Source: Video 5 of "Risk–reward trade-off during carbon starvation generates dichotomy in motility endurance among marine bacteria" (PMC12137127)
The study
The authors grow marine bacterial isolates (Gammaproteobacteria) in rich marine broth, wash them into a medium without carbon, and use video microscopy and cell tracking to measure swimming over about 2 days.

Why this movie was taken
It shows example strains, one per species, after 22–28 h of starvation. It is a 3 × 3 composite. Left to right, top row: 1F155, 1F175, 5F79 (Vibrio lentus); middle: 5S149 (Vibrio kanaloae), 9ZD137, 12G01; bottom: D2M19, FF-500 (Vibrio splendidus), ZF211. Cells are unlabelled, filmed by phase contrast (×20 by default) at the mid-plane of a 1-mm-deep chamber; there is no fluorescent marker. Each panel covers about 0.3 × 0.3 mm. Playback is twice the acquisition speed (25 frames per second by default); no clock or scale bar is visible in the first and last frames. Drift of the fluid may be visible; it was subtracted only before trajectory analysis. The even grey suggests background subtraction, but the caption does not say so.

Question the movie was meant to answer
How do cells of each strain move after about a day without carbon, and do the strains differ?

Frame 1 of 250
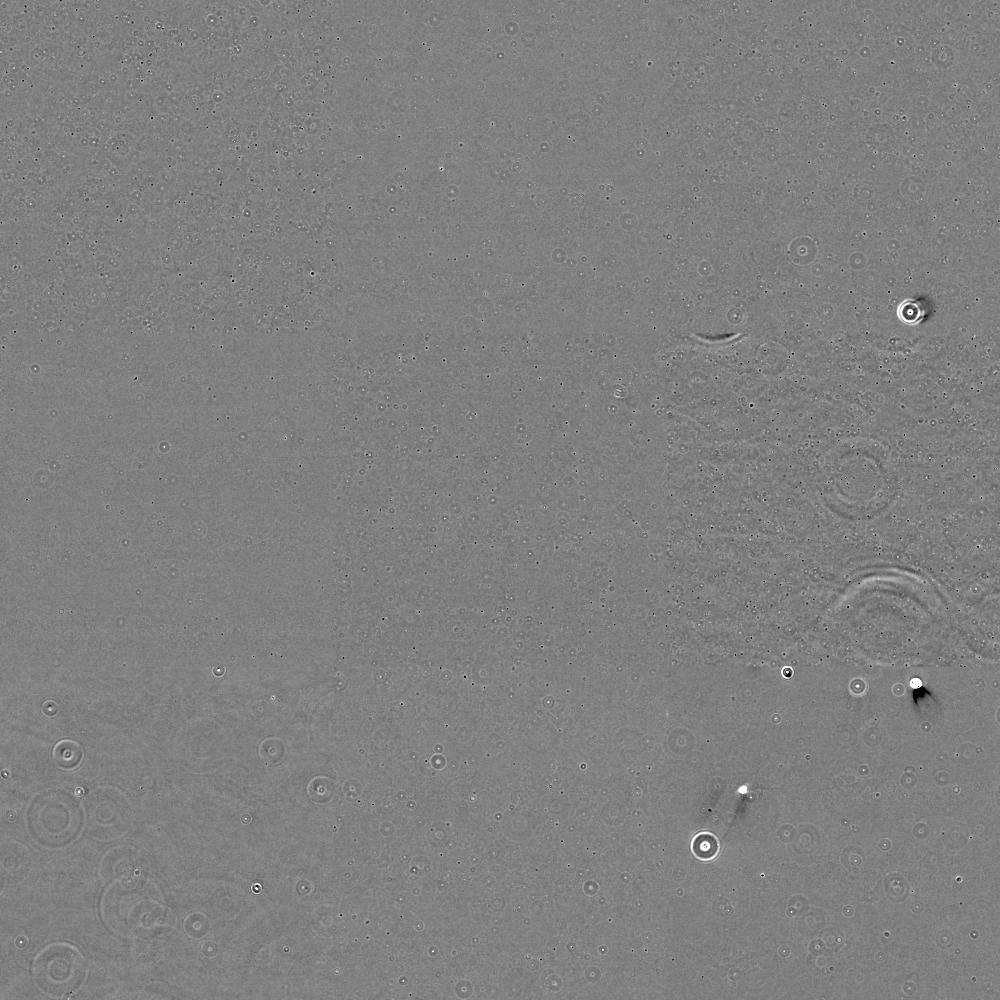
These are free-living marine Gammaproteobacteria, nine strains in separate panels, suspended far from any wall after about a day without carbon. A swimming bacterium turns its flagella with a motor driven by ions flowing into the cell; in vibrios studied elsewhere, a polar flagellum runs on sodium and reversals plus flicks reorient the cell. Without external carbon, that ion gradient must be paid for from internal reserves such as storage polymers or recycled RNA and protein. Each strain therefore faces a trade-off: keep swimming and perhaps find food, or stop and save energy. The roughly 10 s of real time ahead should separate directed, individual paths from Brownian jiggling and shared drift.

For now, cells are dispersed as small dark points where they lie in focus and as faint rings where they sit above or below the focal plane. 1F155 and 12G01 look densely populated, while 5S149 shows few cells, though density says nothing about motility. The much larger bright bodies in 5F79 and ZF211 are probably aggregates or debris; their dark shadows, if left by background subtraction, suggest passive drift. A single frame cannot show which cells swim, and subtraction may hide any that stay still.

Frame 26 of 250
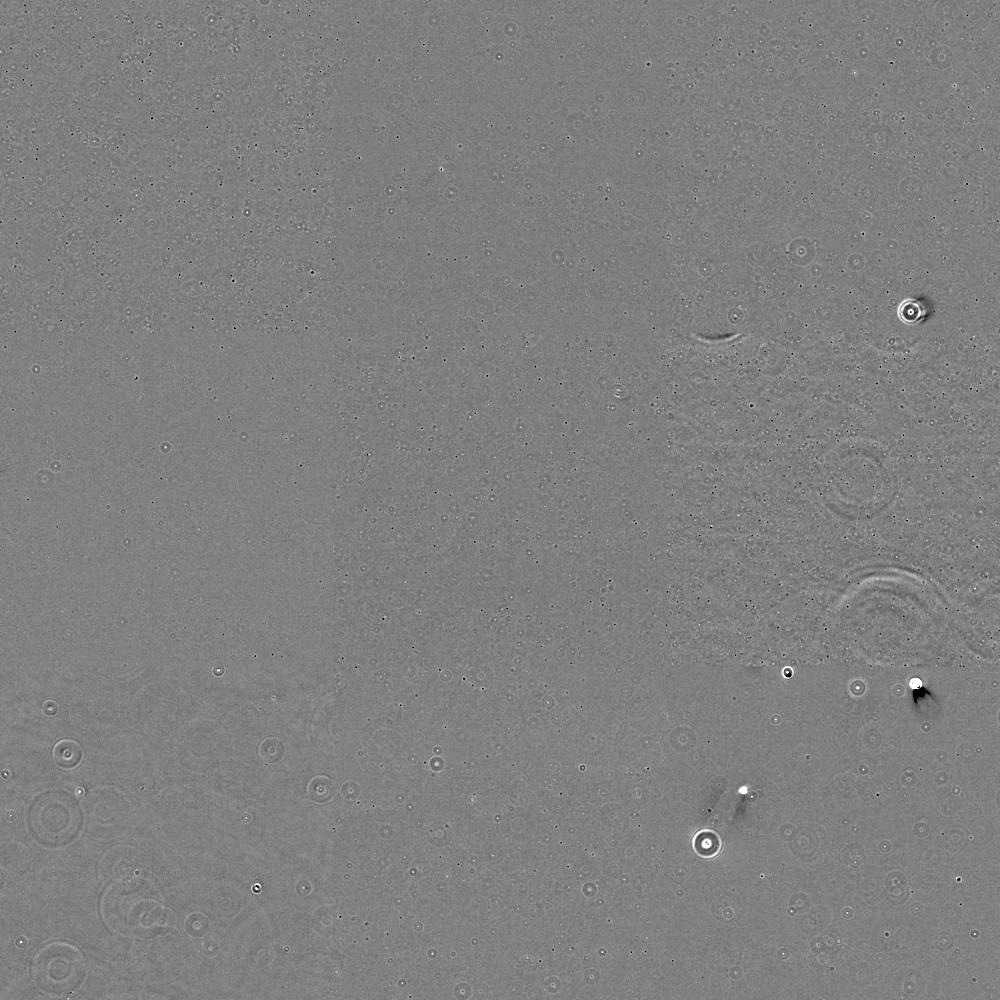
Most of the resolvable cells are not swimming during this first second or so; they stay suspended and move no more than thermal jiggling or slow drift would carry them. A bacterium swimming at tens of micrometres per second would have crossed a good fraction of its panel, yet nearly all sharp cells in every strain, including crowded 1F155 and 12G01, are found again within a micrometre or two. Their flagellar motors are therefore probably stopped or producing little thrust, whether from a low ion gradient, regulated shutdown or loss of flagella; the movie cannot separate these.

The fluid is not quite still. Cells of 1F175 and FF-500 shift together by a little over 1 µm, and those of 5S149 and 9ZD137 by less, which independently steered swimmers would not do. In ZF211 a large ringed body moves about 3 µm while the sharp cells away from the large bodies hold their places. Since still cells remain visible, background subtraction is not erasing them wholesale, though cells fixed for longer could still be lost.

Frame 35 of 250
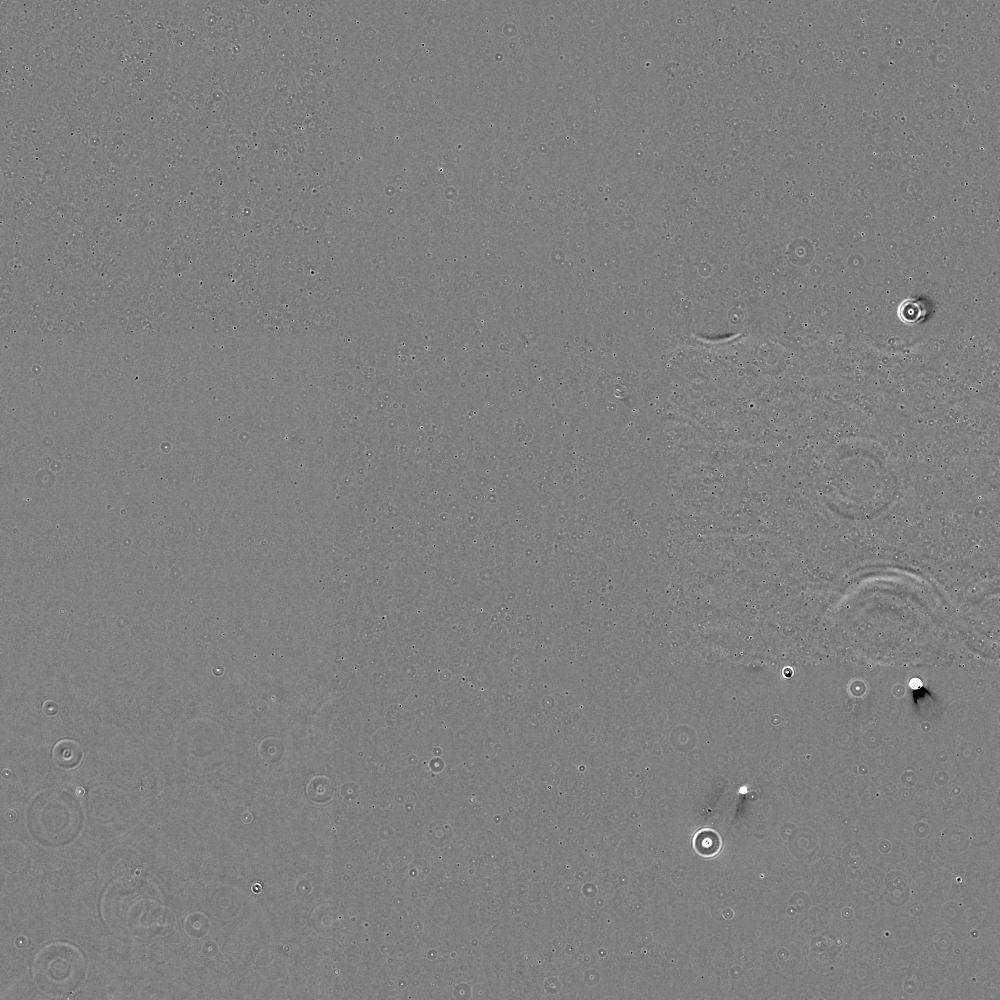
In all nine strains the resolvable cells are still not swimming: over this roughly one-third of a second, individual cells keep their places and their spacing to neighbours. A swimmer at a typical 40 µm/s would have moved about 14 µm, many body lengths, so these cells are making little or no net headway. Neighbours do shift together, but only by about 0.1–0.6 µm, at most one to two micrometres per second; fluid drift this slow can neither hide nor imitate swimming. This strengthens the earlier reading of idle or weakly driven flagella, although a motor turning too slowly to move the cell would look the same.

Sharp cells in 5F79, FF-500 and ZF211 are nearly all present at both ends of the interval, and none traces a fast path, so there is no sign of a motile minority there. The large ringed body in ZF211 moves about a micrometre, consistent with a passive particle.

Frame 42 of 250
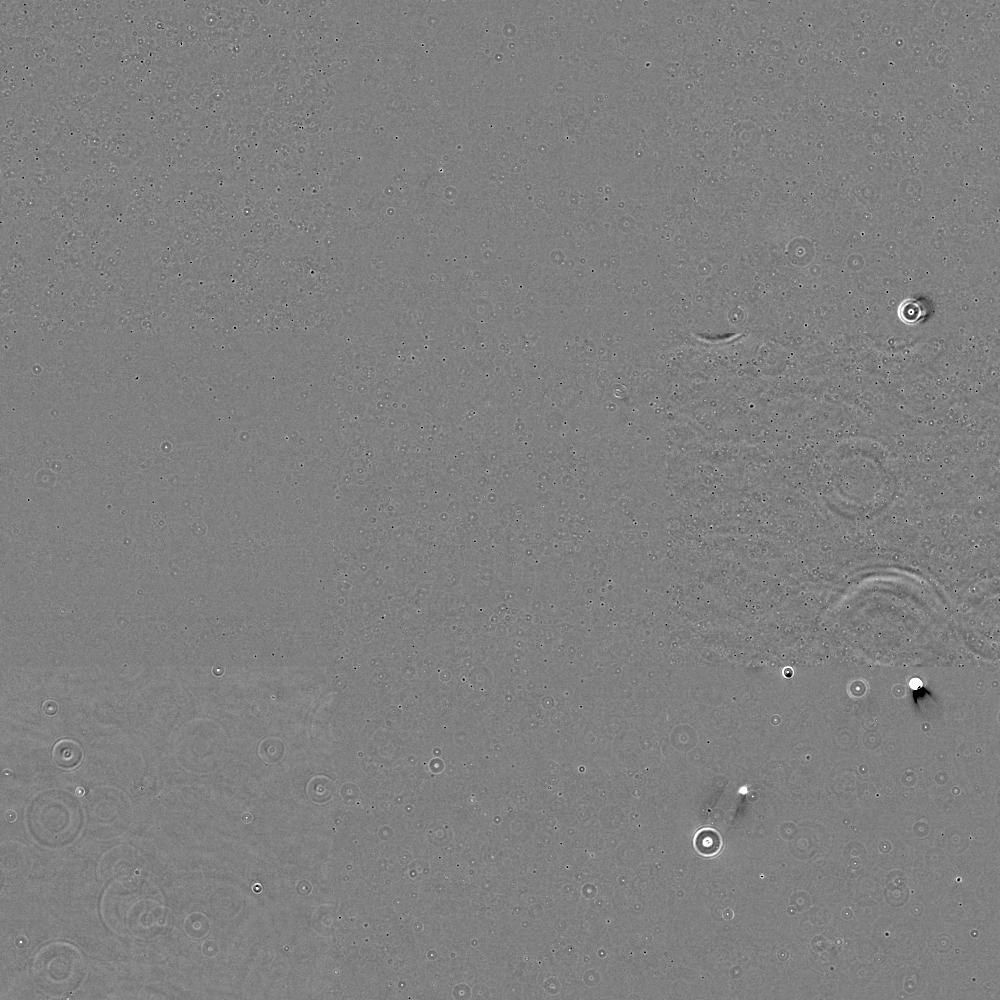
No strain visibly changes how it moves over this roughly 0.3 s, and the cells that can be followed remain non-swimming. In 12G01 the dark cells keep their places among their neighbours, as do the sparse cells of 5S149 and the in-focus cells of 5F79 near its large body. Swimming at 40 µm/s would have carried them about 11 µm, whereas Brownian motion should displace a micrometre-sized cell by less than 1 µm, too little to see here. This fits motors giving no useful thrust, but does not say whether energy is short or the motors are shut down.

The crowded strains can be read the same way: about 100 sharp cells in 1F155 and 200 in 12G01 nearly all have a counterpart in the same place at the end of the interval, and no cell traces a stepwise path. Faint cells vary in contrast without moving, as expected near the noise level or slightly out of focus.

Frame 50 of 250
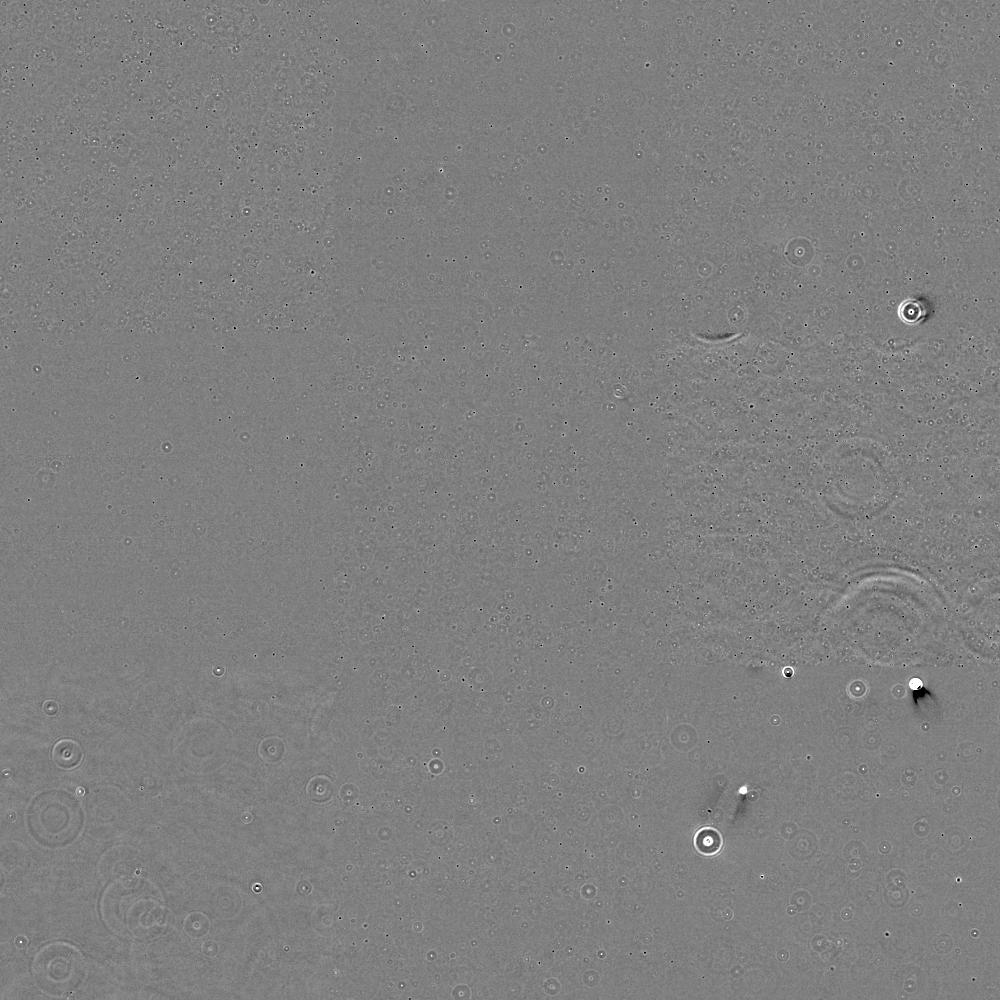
The cells that can be followed still make no headway over this roughly 0.3 s: the sparse cells of 5S149, the small ringed bodies of D2M19 and the dark cells of 12G01 all keep their places, and the large bodies of ZF211 shift by about a micrometre at most. Their flagella are probably giving no useful thrust, and the fluid moves each panel's cells together by only about half a micrometre or less, too little to hide or mimic swimming.

Cells that stay put are the easiest to recognise again, so the crowded strains need a separate check for arrivals and departures. In 1F155 all of about 100 sharp cells remain and almost none appears at a new site, and 12G01 also keeps nearly all of its own. A swimmer at 40 µm/s would have left its place by more than 10 µm, so few if any in-focus cells of these strains are swimming.

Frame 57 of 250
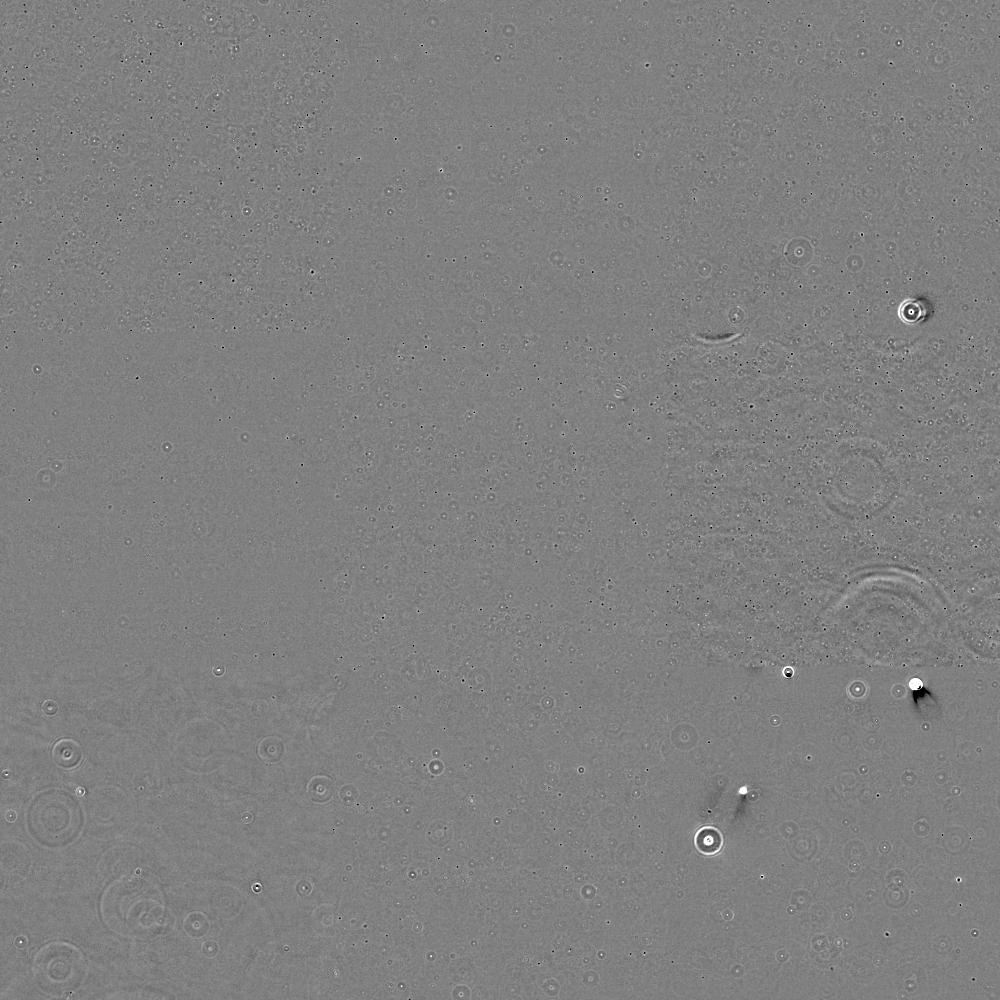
The cells of 5S149 show no sign of a motile minority: every sharp cell in the panel at the end of this 0.3 s interval was already there at its start, shifted by only a fraction of a micrometre together with its neighbours. Cells swimming in from another depth would appear where no cell had been, and none does. Sinking or diffusion would also move a bacterium by less than about 1 µm in that time, so the population in focus is simply the same non-swimming cells, with flagellar motors that probably give almost no thrust.

Elsewhere the picture is the same. The small ringed bodies of D2M19 hardly shift, the large ringed body of ZF211 creeps less than a micrometre, and the sharp cells of 12G01 nearly all keep their places in the crowd. Slow flow moves whole fields together and cannot be supplying new arrivals. No difference in motile fraction between the strains is visible.

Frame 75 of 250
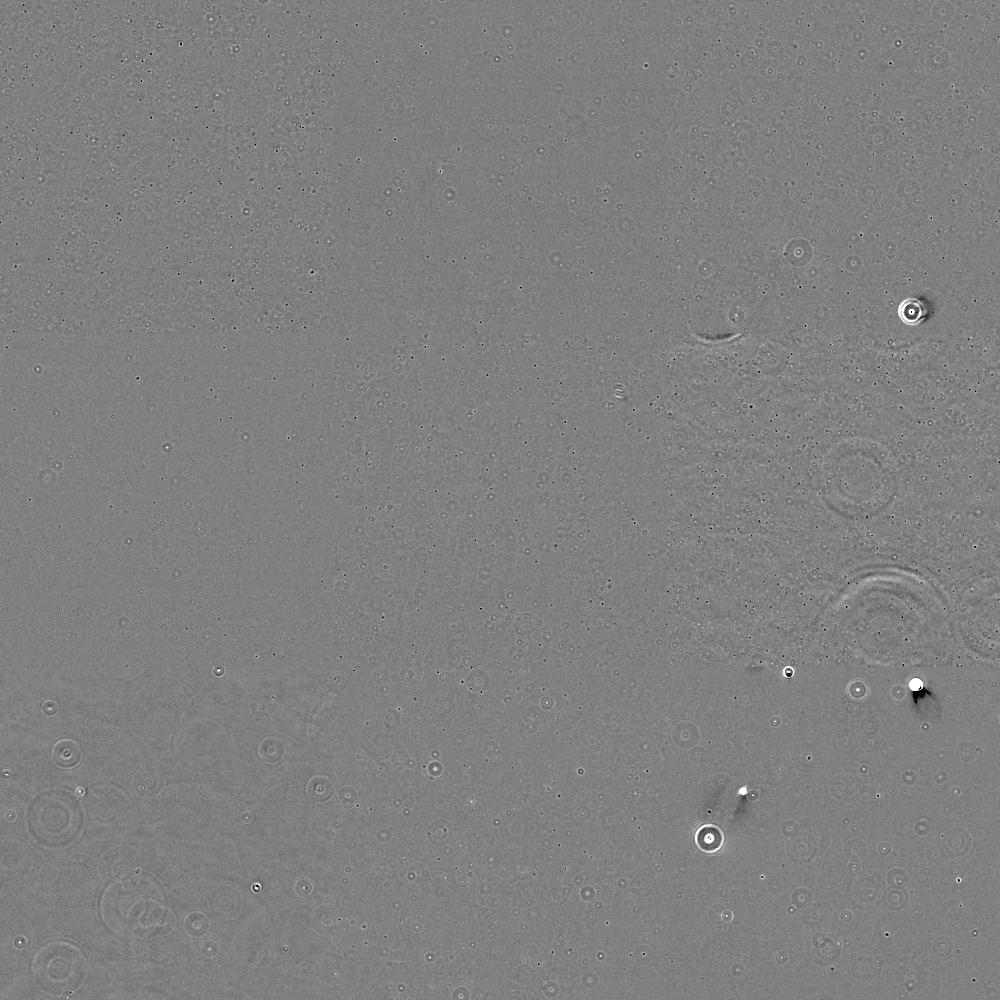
Most cells that can be followed stay suspended without swimming for another 0.7 s, so their motors still give little or no useful thrust. At 40 µm/s a swimmer would have gone nearly 30 µm, about a tenth of a panel, while the sharpest cells in 5S149, the dark cells in 12G01 and the small ringed bodies of D2M19 stay within a micrometre or two, about what diffusion or slow drift allows.

The drift shows in its shared direction: the cells of FF-500 move together by a little over 1 µm and those of 5S149 by about half that. In ZF211 the large ringed body shifts about 2 µm while its bright neighbours hardly move, probably slow passive drift, and the small bright-ringed cells below it stay at their sites throughout. No cell in crowded 1F155 or 12G01 traces a swimming path either.

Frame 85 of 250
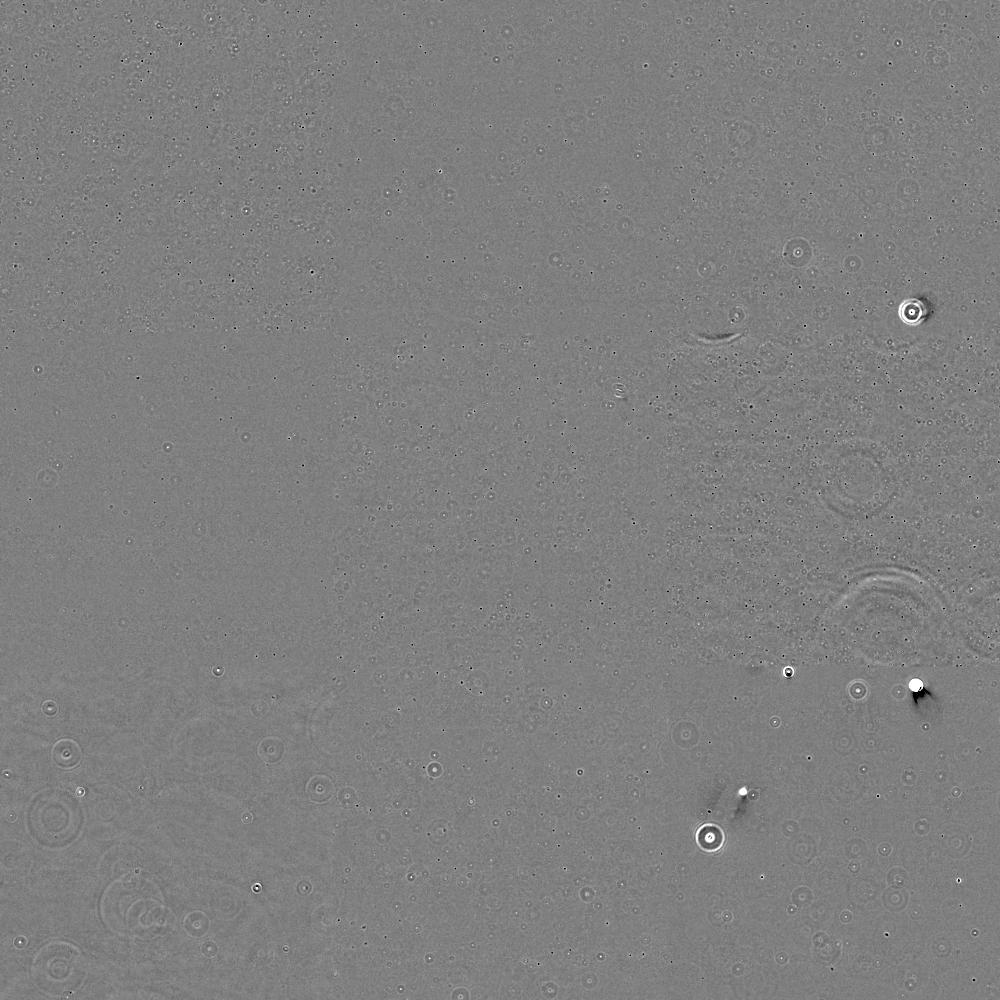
The motility state of the strains did not visibly change over this 0.4 s, and the cells that can be followed still make no headway. The sharpest cells of 5S149, a distinct cell of 9ZD137 and the dark pair in 1F155 keep their places throughout, where a 40 µm/s swimmer would have covered about 16 µm. They do not move out and return either, so a swimmer that reversed back to its start does not explain their fixed positions. Their flagella therefore probably give no useful thrust, though this does not show whether they lack energy, have shut the motor down or have lost the flagellum.

The small ringed cell below the large body in ZF211 dims a little but stays at the same site, so it has not swum away. The large body itself shifts only about a micrometre, as passive drift would. Among the crowds of 1F155, 9ZD137 and 12G01, nearly every sharp cell is found again and none traces a swimming path.

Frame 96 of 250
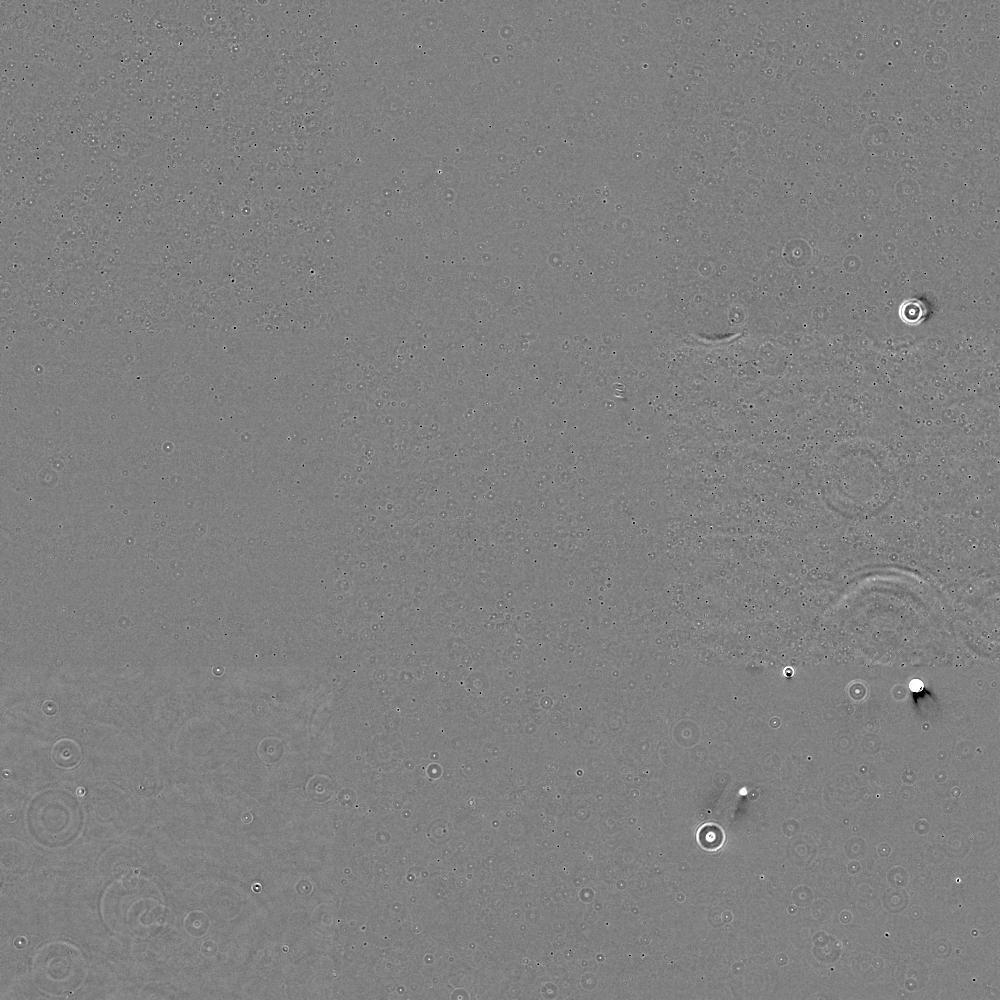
The motility state again did not visibly change over about 0.4 s, and the cells that can be followed remain suspended without swimming. This includes several sharply focused cells of 5F79 and the most distinct cell of 12G01, which can be followed throughout and keep their places, where a swimmer at 40 µm/s would have covered about 18 µm. Their motors are probably giving no useful thrust; a brief pause is less likely, as the 12G01 cell has also held still in earlier intervals. The ringed body in ZF211 shifts by about 1 µm, which corresponds to a current of two to three micrometres per second at its depth, far slower than swimming.

In 5S149 all of the sharp cells are still present at the end, creeping together by about 0.3 µm, so none has swum out of focus. In crowded 1F155 no sharp cell is lost or gained either.

